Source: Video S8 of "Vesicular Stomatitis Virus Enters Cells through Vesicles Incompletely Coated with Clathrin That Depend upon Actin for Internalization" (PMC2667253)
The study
The authors film single, dye-labelled VSV particles on live BSC-1 cells (a monkey kidney line) expressing fluorescent clathrin together with other tagged proteins, and compare virus uptake with ordinary clathrin-coated pits.

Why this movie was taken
It belongs to a set testing whether parts of the actin machinery are found at pits that contain virus. Cortactin is an activator of the Arp2/3 complex, which nucleates actin. No drug treatment is mentioned for this movie. Left panel: overlay of VSV (blue, Alexa Fluor 647), clathrin light chain (red, tom-LCa) and cortactin-eGFP (green). Right panel: the cortactin signal alone, in grey, same field. The caption says a circle marks the virion of interest in both panels; it is not evident in the first and last frames. Spinning disc confocal; the study images the bottom cell surface. Printed clock 00:00:00 to 00:09:16, read as h:min:s, about 4 s per frame; playback 10 times real speed. No scale bar is seen.

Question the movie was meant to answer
Does the cortactin signal at the circled virus particle change over time, and if so, when relative to the clathrin and virus signals?

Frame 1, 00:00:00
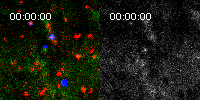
VSV is a bullet-shaped virus, known from other work to be about 180 nm long and 70 nm wide. It binds the plasma membrane through its surface glycoprotein and enters largely by clathrin-mediated endocytosis. Normally, adaptors recruit clathrin to a membrane patch, the coat grows and curves over tens of seconds, dynamin cuts the neck, and the coat is shed. A virion is long for such a pit, so closing it may need extra force. Branched actin could supply that force: cortactin binds Arp2/3 and actin filaments, and also dynamin, so a brief cortactin rise late in coat growth would suggest local actin assembly, though it would not show that actin is required.

At the start, the cell's lower surface holds many clathrin spots, probably pits or coated patches at different stages, while cortactin is mostly diffuse and patchy with few distinct puncta. The virus particles differ. The largest, brightest virus spot, possibly a clump, has no clear clathrin or cortactin focus. Another overlaps both proteins, and a smaller one nearby has a compact cortactin spot just beside it. Two more virus signals coincide with clathrin. One frame cannot separate recruitment from chance overlap, and with no circle evident, the virion of interest is not yet identified.

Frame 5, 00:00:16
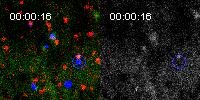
The virion of interest appears to have just landed on the cell. A bright virus particle is absent at this site at 12 s and sits in the circle at 16 s, so it probably diffused in from the medium and bound the membrane within one frame interval. It lies beside, not centred on, a clathrin spot that has been there since the start. That coat therefore formed before this virion arrived, and whether it will capture the virion or the cell will build a new one is open.

Cortactin has no focus under the virion yet, only a faint speck at the neighbouring clathrin spot. That spot also showed brief cortactin at 8 s, before the landing, so this virion cannot have triggered it; an ordinary pit or noise could explain it. The weak virus signal seen there at the start was gone by 8 s and was probably not this particle.

Elsewhere, the large virus spot drifts without a stable clathrin focus, as expected if it is bound but uncaptured.

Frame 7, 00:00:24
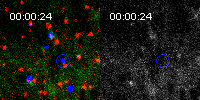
The virion has not been captured by the coat it landed beside: it is still moving over the cell surface, probably diffusing with its bound receptors. It shifts by about its own spot width in each 4 s step, leaving the old clathrin spot in place, and by 24 s it lies against a second clathrin spot. That spot was already near this position at 16 s, so again the coat formed before the virion arrived. Whether this contact is capture or a chance encounter needs more frames.

Cortactin still forms no focus under the virion. The first clathrin spot keeps a faint cortactin speck after the virion has left, which supports the earlier view that the speck was independent of it.

Another virus particle, toward the lower-left part of the field, moves together with its compact cortactin spot, which stays on the trailing side. Such co-movement makes chance overlap less likely. Actin on a moving vesicle is one guess, but these frames cannot show whether that particle is internalised.

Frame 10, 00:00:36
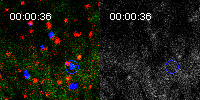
The second coat has not held the virion either: it slid across that clathrin spot and came off the other side, so the earlier contact now looks more like an encounter than capture. The two signals overlap at 28 and 32 s, when the virion moves least, but by 36 s it has jumped about a spot width away and they touch only at their edges. The clathrin spot shifts little. A weak or transient hold is possible; chance diffusion over a coat would look the same. A coat already built around other cargo may have no room for a virion, but that is a guess.

Cortactin stays at background under the virion, even during overlap, so clathrin proximity alone does not bring it.

The lower-left particle keeps its cortactin focus, now dimmer, on the same side even as it shifts slightly back. "Trailing" was therefore too strong: the focus seems attached to the particle, without evidence that it pushes.

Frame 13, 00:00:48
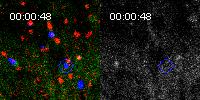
The circled virion is still uncaptured and wanders between pre-existing coats rather than settling in one. By 40 s it has left the second clathrin spot and touches a third; at 44 s it lies between the two, and by 48 s it is back against the second. This reversal fits diffusion on the membrane with repeated coat encounters, though brief weak holds remain possible. Cortactin still forms no focus under it.

The lower-left particle makes a directed run of several spot widths, fastest at first and slowing by 48 s. Its cortactin focus stays behind it, brightest at 40 s, so "trailing" fits this run after all. The offset persists as the particle slows, arguing against mere lag between channels. Some clathrin signal overlaps it from 40 s. Actin-driven propulsion is plausible, but motor transport with attached actin is too.

At the first clathrin spot, cortactin sharpens at 40 s and weak virus signal reappears, so a dim particle may sit there; its earlier loss may have been flicker.

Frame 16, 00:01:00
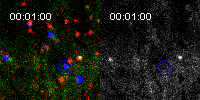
The first coat the virion touched is now recruiting cortactin strongly, while the circled virion gets none. Cortactin there is weak at 52 s, rises at 56 s and forms a bright compact focus by 60 s, well above its earlier flicker. Clathrin is still present, so the burst falls late in a coat at least a minute old, as expected if branched actin assembles before scission. Loss of clathrin next would support that. A trace of virus signal persists, but it is too weak to say whether this coat holds a particle.

The circled virion moves away from the second coat, then drifts partway back in shrinking steps. It may be becoming confined, but no clathrin spot grows beneath it.

The lower-left particle makes another quick step at 52–56 s, then nearly stops. Its cortactin again trails and is brightest just after the step, which fits actin-driven movement without proving it.

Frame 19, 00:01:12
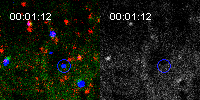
The first coat's cortactin burst is over, but the coat is not: its focus, brightest at 60 s, dims from 64 s and by 72 s is back at about the weak level it had before the burst, so the peak lasted roughly 10–15 s. Some cortactin stays on the coat, and clathrin is as strong as before, so the loss expected after scission has not followed. A failed closure attempt, or a coat releasing only part of its membrane, is possible.

A virus-containing clathrin spot near the top left now recruits cortactin: faint at 64 s, clear at 68–72 s. This pairs all three signals at one site, though its virus was there from the start.

The circled virion barely moves and sits between two coats, with neither clathrin nor cortactin building beneath it. Confinement looks likelier, but capture has not begun.

The particle at the left edge reverses direction by 72 s, and its cortactin switches to the new rear side, strengthening the case for actin-driven movement. The large virus spot also gains a cortactin focus on its flank at 64 s, then behind it at 68 s as it moves away, fading by 72 s.

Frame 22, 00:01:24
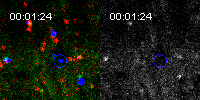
The circled virion is still mobile and uncaptured. It creeps about one spot width over 12 s, in steps shorter than its early ones, so the confinement I suggested is loose at best. Neither clathrin nor cortactin builds beneath it. A dimmer virus signal now stays close by, possibly a second particle.

Another particle in the upper part of the field jumps onto a neighbouring clathrin spot at 76 s and is back off by 80 s, so this virus too can meet a coat without being held.

The virus-containing coat near the top left reaches its cortactin peak at 76–80 s and dims by 84 s, yet keeps its clathrin and virus. Like the earlier burst, this one has not ended in visible coat loss, so cortactin alone does not mark scission.

At the left-edge particle, cortactin swings to the opposite flank as the particle shifts away from it, fitting a push. The large virus spot instead moves slightly toward its flickering cortactin focus, which weakens simple rear propulsion there.

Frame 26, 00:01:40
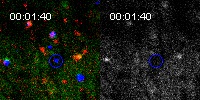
The circled virion is still free on the membrane: it is nearly stationary to 96 s, then steps about one spot width between 96 and 100 s, away from the coats on its far side. That release argues against stable capture, and neither clathrin nor cortactin accumulates beneath it. The dimmer companion moves off on its own, so it is a separate particle.

The upper-field virus may be gaining a coat. Clathrin overlaps it at 96 s and more strongly at 100 s, although the particle moves in between, so clathrin seems to travel with it. A second chance encounter remains possible until it is followed longer; cortactin has no compact focus there.

The coat pair beside the circled virion draws together as cortactin sharpens there, from 96 s. At the top-left coat, cortactin keeps fading while virus and clathrin persist.

The left-edge particle creeps away from its cortactin, consistent with a push. The large virus spot instead shifts toward where its cortactin lay as that focus disappears, again arguing against rear propulsion.

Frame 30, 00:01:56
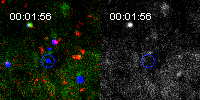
The virus-containing coat near the top left is launching a second, stronger round of cortactin recruitment. Its cortactin is faint through 108 s, turns bright at 112 s and is the brightest focus in the field by 116 s, about 36 s after its first peak. The virus persists, and clathrin is weaker and lies toward one edge. Repeated actin assembly at one coat fits a stalled or retried closure. Scission with retained actin is also possible, so the fates of clathrin and virus will be informative.

The circled virion remains uncaptured: it dwells through 112 s, then jumps about one spot width by 116 s, without clathrin or cortactin.

The upper-field virus keeps some clathrin as it moves, supporting association. However, it has moved onto a neighbouring clathrin spot, so the stronger overlap at 116 s need not mean coat growth.

The left-edge particle slows as its cortactin fades away. The large virus spot regains cortactin by 104 s and edges slightly away from it, so a push there is again possible but unproven.

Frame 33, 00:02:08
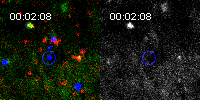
The virus-containing coat near the top left keeps its second cortactin round going without losing its clathrin. Cortactin stays bright throughout and is slightly stronger at 128 s than at its first rise about 16 s earlier; clathrin overlaps it more strongly from 124 s, with virus still on one side. That disfavours completed scission with prompt uncoating and fits a coat still working at closure, probably with sustained actin assembly, though a long-lived clathrin patch with recurring actin would look similar.

The circled virion dwells until 124 s, then steps about one spot width by 128 s, still without a clathrin or cortactin focus.

The upper-field virus slows and keeps some clathrin while a neighbouring clathrin spot stays distinct beside it. This supports a coat of its own, but without clear growth.

As the left-edge particle shifts outward by 124 s, a faint cortactin speck reappears behind it, fitting a push. The large virus spot makes its largest step of this interval at 124–128 s, after its cortactin has gone, so a local cortactin focus is not needed for its movement.

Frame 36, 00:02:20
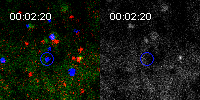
The virus-containing coat near the top left may now be finishing, and it loses clathrin first: clathrin drops by more than half between 128 and 132 s while cortactin is still at its brightest, and only a trace is left at the edge by 136 s. Cortactin then falls at 136 s and is faint by 140 s, while virus remains. This is the first cortactin round here accompanied by clear clathrin loss, as expected if actin assembly peaks around scission and uncoating. Still, clathrin here has weakened and recovered before, and a stationary virus signal cannot prove internalisation, so later frames must show that the coat stays lost.

The circled virion only creeps and remains uncaptured, without clathrin or cortactin building beneath it.

The upper-field virus shifts away from the neighbouring clathrin spot by 140 s yet keeps its own clathrin, strengthening the case for a coat travelling with it. The compact cortactin speck appearing nearby at 136 s lies beside a different clathrin spot.

The large virus spot leaps away from nearby clathrin between 132 and 136 s, again without a cortactin focus.

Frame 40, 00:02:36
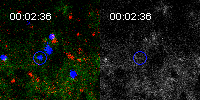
The virus-containing coat near the top left has nearly lost its virus as well as its coat, so uptake is possible but unproven. Its virus signal drops to a dim trace by 144 s, and its cortactin is near background by 144–148 s. Scission followed by the vesicle leaving the focal plane would fit, as would detachment of the particle. However, a weak compact clathrin spot shows again beside the trace at 152–156 s, which a clean uptake does not predict unless a new coat has started there.

The first coat that the circled virion touched finally ends. Its cortactin, present at varying strength since its burst at 60 s, is still bright to 144 s and fades from 148 s; clathrin weakens over the same frames and is clearly reduced by 156 s. Actin machinery therefore accompanied this coat, which carries no evident virus, for well over a minute before it was lost, rather than in one brief late burst.

The circled virion jumps about one spot width between 144 and 148 s, then nearly stops. Clathrin specks over it at 144–152 s are too weak to call a coat, and cortactin stays at background. A large virus signal appears beside it at 156 s, probably a new arrival.

The upper-field virus keeps its clathrin. The left-edge particle regains inward-side cortactin without moving away from it, so cortactin there does not always accompany a push.

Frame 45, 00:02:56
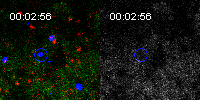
The circled virion is still uncaptured but now moves little: it stays almost in place to 168 s, then creeps less than one spot width. Clathrin specks overlie it at 168–172 s and are gone by 176 s, so no coat has formed, and cortactin stays at background. The large virus signal beside it lasted one frame, so it was a brief visitor. A dim, mobile particle remains nearby.

The upper-field virus is now nearly stationary and keeps its clathrin throughout, as expected for a captured particle, without a compact cortactin focus.

Near the top left, clathrin becomes distinct again from 164 s beside a persisting weak virus signal, without cortactin. This weakens the case for uptake there; an incomplete event or a new coat at the same site fits as well.

The first coat's close neighbour, right of centre, largely disappears between 172 and 176 s without a compact cortactin focus, so visible late cortactin is not universal. The left-edge particle steps toward its cortactin by 160 s, against a simple push, and the large virus spot leaps by 176 s without any focus.

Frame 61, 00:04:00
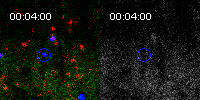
The circled virion is still uncaptured, although it barely moves until 228 s. It then shifts by almost a spot width by 240 s, so its long dwell was not a lasting hold. Clathrin overlies it at 220 s but does not build. A compact cortactin focus appears beside it at 192 s, then travels away through the cytoplasm or along the cell's lower surface, several spot widths by 220 s. The focus never centres on the virion, so it looks like a moving actin structure passing by rather than uptake starting there.

The large virus spot has cortactin on one flank from 188 to 208 s, having moved away from that side. It drifts back once the focus fades, consistent with a push, but its next outward shift by 240 s occurs without cortactin.

The upper-field virus stays in place while its clathrin weakens by 220 s and returns. At 236 s it gains its first compact cortactin focus, which dims but remains at 240 s, so this long-lived coat may be starting actin assembly.

Near the top left, clathrin is lost by 180 s. The weak virus signal jumps away by 196 s, lies beside another clathrin spot at 204–216 s and is gone by 224 s. This could be a departing vesicle or simply a dim mobile particle.

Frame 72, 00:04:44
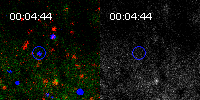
The circled virion remains free on the membrane. It shifts by under a spot width by 248 s, creeps through 276 s, then jumps about one spot width by 284 s. Weak clathrin lies at its edge from 264 to 276 s but does not build, and cortactin stays at background, so another dwell ends without capture.

The upper-field coat carries cortactin for about half a minute and then loses it without uptake. The focus stays on the virus, compact at 252 s and again at 260–268 s, and is weak by 276–284 s, while virus and clathrin remain. It lies on the flank away from the neighbouring clathrin spot, so it probably belongs to the virus's own coat. An actin-assembly attempt that did not complete closure is one reading.

In the lower field, a clathrin site without evident virus recruits cortactin: faint at 264 s, strongest at 276 s, still bright at 284 s with clathrin present. This again suggests ordinary coats recruit the actin machinery.

A particle entering at the lower left moves inward without a cortactin focus, so such movement does not require one.

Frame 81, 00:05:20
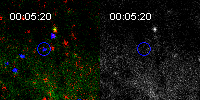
The circled virion is still diffusing slowly on the membrane rather than being captured. It drifts about one spot width by 296 s, nearly stops until 312 s, then edges toward a stable clathrin spot by 320 s. That coat was already there, and the two remain separate. Neither clathrin nor cortactin builds beneath the virion.

A clathrin coat right of centre without evident virus gives a clearer sequence: its cortactin appears by 296 s, peaks at 308 s and fades, and by 320 s its distinct clathrin is gone. This fits late actin assembly before scission and uncoating, although scission itself is not seen. Another clathrin site at the lower edge has a stronger burst at 304–312 s, but may then leave the field.

The upper-field virus keeps its clathrin without compact cortactin, while a separate coat on its other side recruits cortactin, faint at 312 s and bright at 320 s. Two coats a short distance apart thus recruit cortactin at different times, as expected if each coat starts actin assembly locally.

A dim particle crosses the lower left between 308 and 320 s without a cortactin focus, again showing that movement does not need one.

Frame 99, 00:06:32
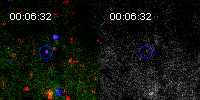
The circled virion now appears to be captured by a coat growing beneath it. Clathrin flickers over it at 332–336 s, shows in every frame from 344 s and becomes a distinct overlapping spot by 364–380 s. Its mobility falls at the same time: the average shift per 4 s drops from about a quarter of a spot width before 344 s to under a tenth from 348 s. The neighbouring clathrin spot remains separate, so this coat probably assembled at the virion rather than being met by diffusion, as reported for other VSV particles (PMC2947997). Clathrin and virus both look smaller at 392 s, which may be flicker or defocus. Cortactin has no convincing focus there yet, so coat growth precedes any cortactin recruitment.

The upper-field virus shifts toward the neighbouring coat by 332 s, after that coat's cortactin burst has ended, then drifts back still overlapping clathrin, without a burst of its own.

A lower-left particle has cortactin on its inward flank at 332–344 s as it moves outward, fitting a push. A clathrin-rich site at the lower edge recruits cortactin by 380 s while a virus lies alongside, not centred on it.

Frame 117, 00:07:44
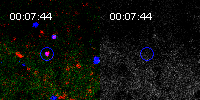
The circled virion is now firmly captured, and its coat is still growing. Clathrin overlaps it in every frame from 404 s and becomes clearly stronger by 452–464 s, so the weaker signal at 392 s was not the end of the coat. The virion creeps only about half a spot width in 72 s, unlike its earlier jumps, as expected for a particle held by its coat. The neighbouring clathrin spot fades meanwhile, so coat growth is local. Cortactin shows only a one-frame speck at 456 s: about two minutes of coat assembly have proceeded without a lasting cortactin focus, leaving late recruitment possible.

The upper-field virus keeps its clathrin and carries a faint cortactin speck, persistent from about 424 s. This is its second cortactin episode, weaker than the first near 236–268 s and again without coat loss so far.

A particle at the right edge has a bright cortactin focus behind it at 416 s after moving, fitting a push, but it advances again by 452 s without one.

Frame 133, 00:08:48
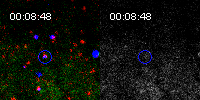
The virion's coat now reaches the step the movie was made to catch: late in coat growth, the cell briefly recruits cortactin to the site. Clathrin stays strong on the nearly stationary virion and is strongest at 516 s. Cortactin is faint from 500 s, jumps to a clear compact focus at 512 s, holds that level through 520 s, is fading at 524 s and near background by 528 s, so the whole episode lasts roughly 25–30 s and its bright phase about 10 s. The focus lies about half a spot width to one side of the virion, as might occur if branched actin assembles against one flank of an incompletely closed pit. Clathrin starts to fall at 520 s, while cortactin is still at its peak, and is under half its maximum by 528 s. The virion shifts more per frame at 524–528 s than it did while held. Both fit scission and the start of uncoating, but residual clathrin remains and earlier coats here recovered, so completion is unproven.

The upper-field virus keeps its clathrin but loses its cortactin speck by 480 s, so about a minute of weak cortactin has passed without uptake. Near the lower edge, another virus moves together with overlapping clathrin from 484 s, suggesting a shared structure. It has only faint cortactin until 524 s, when a small focus appears on it, dimmer by 528 s.

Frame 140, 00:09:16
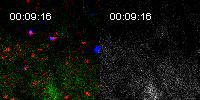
The circled virion has most likely been internalised. Its coat has almost gone by 532 s, while the virus signal, though ragged, is still about as strong as before. By 536 s the virus is gone too, lost within one frame interval, and neither virus nor a compact clathrin spot returns at the site through 556 s. Unlike the coats that recovered earlier, this one stays lost. The order is long coat growth, cortactin at its brightest at 512–520 s, clathrin loss between 520 and 532 s, then virus loss. A virus that outlasts its coat for a moment and then vanishes fits scission, uncoating and the vesicle leaving the focal plane, although scission is not labelled and detachment would also remove the virus. A virus with clathrin seen lower in the cell at 536 s is too far away to identify as this virion.

The virus near the lower edge, still overlapping clathrin, also recruits cortactin: a bright compact focus lies at it by 536–540 s and persists to 552 s as it reaches the edge of view, so its outcome is not seen. The broad cortactin around it probably reflects cortical actin.

The upper-field virus keeps its clathrin without a cortactin focus. Its neighbour overlaps clathrin only at 556 s, possibly another encounter.

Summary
VSV enters largely by clathrin-mediated endocytosis: a clathrin coat bends the membrane around the particle, and branched actin, which cortactin helps assemble, may help close it. The circled virion lands by 0:16, then diffuses on the membrane for over five minutes. It touches several existing coats but none holds it, and weak clathrin specks over it vanish without building. From about 5:44 clathrin persists at the virion and strengthens, clearly so by 7:32–7:44, while the virion's shift per frame drops several-fold, as expected if a coat forms there and captures it. Cortactin rises late: faint from 8:20, bright and compact at 8:32–8:40, near background by 8:48. Clathrin peaks at about 8:36, falls from 8:40 and is almost gone at 8:52; the virus, still strong at 8:52, is gone at 8:56, and neither returns at the site by 9:16. Internalisation is the likeliest reading, but scission was not labelled. The study's Arp3 movie shows the same order for another particle. Meanwhile, coats without evident virus also recruit cortactin, with or without prompt clathrin loss, and one is lost without a visible focus.

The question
Yes. Cortactin has no lasting focus under the virion during its diffusion and most of coat growth. It then shows one sustained episode of about 25–30 s: faint at 8:20–8:28, brightest at 8:32–8:40, fading at 8:44, near background by 8:48. It begins roughly two and a half minutes after clathrin starts to accumulate. The bright phase coincides with the clathrin maximum and the start of its fall (8:36–8:40), and precedes virus loss (8:56). The movie answers the timing clearly for this one particle at 4 s resolution. It answers what the burst does only partly: the focus is small and slightly off-centre, internalisation is inferred, and nothing here shows that cortactin or actin is required. Late cortactin bursts at VSV coats, stronger than at ordinary pits, were also reported across many particles in later work (PMC2947997).

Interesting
1. The virion contacts ready-made coats without capture, then acquires its own. This fits the report that VSV is caught by coats starting close to it, on average about two minutes after attachment (PMC2947997); this particle waited longer. Coats already built may not accommodate a virion, or a slow local event may trigger assembly. Moderately sure for this particle; chance could explain it. Test: track many virions with an adaptor label and compare encounters with randomised coat positions.

2. Cortactin can recur or linger at one coat. The top-left virus-containing coat has two peaks (about 1:16–1:20 and 1:52–2:12) with weak signal between, and clathrin falls only during the second. The first coat the virion touched carries cortactin of varying strength from about 0:40 to 2:28 before it is lost, and the upper-field virus has two weak episodes (about 3:56–4:28 and 7:04–7:56) without uptake. Cortactin may mark closure attempts, not just success. Confident of the recurrence, unsure of its meaning; neighbouring pits could merge at this resolution. Test: add dynamin and an acid-quench assay for scission.

3. Some moving virus particles carry cortactin on the rear side, which switches when the left-edge particle reverses (1:12). Actin may push virus-bearing membrane or vesicles. Low to moderate confidence, because other steps occur without cortactin or toward it. Test: image F-actin, inhibit Arp2/3 or depolymerise microtubules, and use acid quenching to distinguish surface from internal particles.

